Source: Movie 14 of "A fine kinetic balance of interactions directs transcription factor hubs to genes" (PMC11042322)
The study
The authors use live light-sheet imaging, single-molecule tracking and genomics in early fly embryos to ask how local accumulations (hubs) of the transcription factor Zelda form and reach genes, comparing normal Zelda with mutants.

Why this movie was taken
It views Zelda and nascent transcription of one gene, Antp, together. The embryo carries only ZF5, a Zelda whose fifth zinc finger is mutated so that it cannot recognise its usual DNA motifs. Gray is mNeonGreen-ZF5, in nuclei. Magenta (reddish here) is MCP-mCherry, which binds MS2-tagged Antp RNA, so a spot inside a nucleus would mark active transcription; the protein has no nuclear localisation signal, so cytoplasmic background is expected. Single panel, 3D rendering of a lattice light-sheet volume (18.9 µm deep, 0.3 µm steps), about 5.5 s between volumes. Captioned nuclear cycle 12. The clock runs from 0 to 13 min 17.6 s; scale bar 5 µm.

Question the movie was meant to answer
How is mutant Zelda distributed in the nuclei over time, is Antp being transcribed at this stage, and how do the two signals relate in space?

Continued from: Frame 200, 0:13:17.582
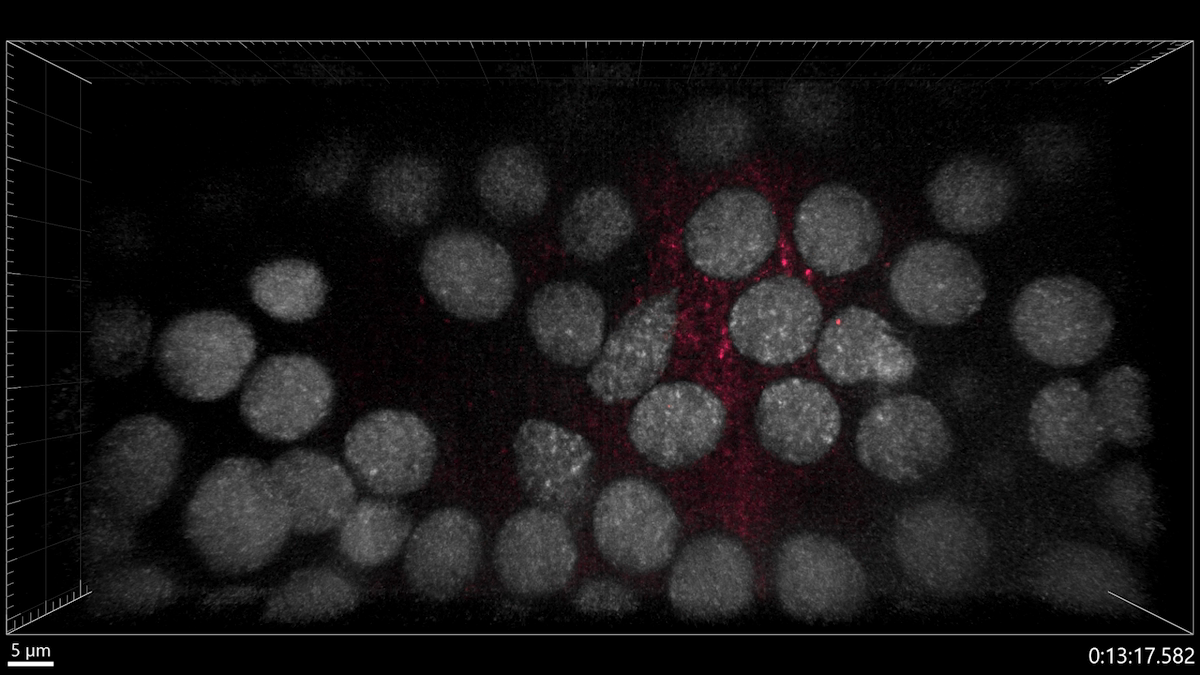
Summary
In the syncytial embryo, nuclei share cytoplasm as the zygotic genome switches on. Zelda normally reads DNA motifs and helps open chromatin. ZF5 lacks normal motif recognition, yet it stays nuclear and forms puncta in many nuclei throughout. Their pattern and prominence change from one volume to the next.

MCP, which binds nascent MS2-tagged RNA, is mostly cytoplasmic, but a few central nuclei carry spots consistent with Antp transcription, and which nuclei do so changes. At the start three nuclei have a spot. The large round nucleus loses its at about 2:13, the oval one at about 4:18 (with short returns until about 6:30), and the steadiest one at about 7:35 after being visible almost throughout. A small nucleus gains a spot at about 7:00 and holds it, with gaps, to the end; the round nucleus touching the wedge-shaped one flickers on from about 9:50. Bursts of initiation in separate nuclei would produce this, though movement in depth could mimic pauses. No visible chromosome condensation or division occurs, so the nuclei appear to remain in interphase. Cytoplasmic MCP signal falls by roughly three quarters, probably through bleaching, so weak late spots may be missed.

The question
The movie answers partly. ZF5 distribution is clear: nuclear, with a diffuse pool plus changing puncta (0:00, 6:47, 13:17), so normal motif recognition is not required for all clustering. Without normal Zelda alongside, changes in hub number or strength cannot be judged.

Antp is probably transcribed, intermittently, in a minority of nuclei (0:00, 3:21, 10:10, 13:17). Rim spots may be cytoplasmic granules, and MCP is visible only centrally, so the active fraction is unknown.

MCP spots sometimes neighbour ZF5 puncta, but no lasting pairing is visible. In four of five followed nuclei, ZF5 at the spot is within about 5% of its level at the same nuclear position at other times; the fifth, with few spots, is somewhat higher. Projection through depth limits this and cannot exclude small or brief hubs at Antp. Normal Zelda hubs also contact an active gene, hunchback, without stable association (PMC6307861), so lack of lasting pairing is not in itself a mutant effect.

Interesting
1. Interphase lasts over 13 minutes, although another ZF5 embryo of the study completes NC12 interphase in about 7.6 minutes. There the nuclei widen from about 7.5 to 9.7 µm; here the clearest round ones are already about 9 µm and barely grow. Their spacing, about 11 µm, fits NC12 better than NC13. The embryo has probably stalled late in interphase, perhaps through light damage or cool conditions; the ZF5 mutation alone is a poor explanation. The duration is secure, the cause is not. Follow siblings from the preceding mitosis at controlled temperature and lower light, with a histone marker.

2. Nuclei vary in size and spacing, and one, flat-sided from the start, is wedge-shaped by 3:21. Crowding also appears in the study's NC13 embryo with ZF5 and Antp-MS2, but much less in the ZF5-only embryo. Cytoskeletal forces, earlier division errors or overlap in depth could contribute. Label lamin, actin and microtubules and compare control embryos.

3. Active nuclei switch off after minutes of steady signal while others switch on, without synchrony. This could be bursting at independent loci or loci leaving view. I am fairly sure of the timing, less of the cause. Track both alleles in 3D with a DNA-locus label alongside MS2.

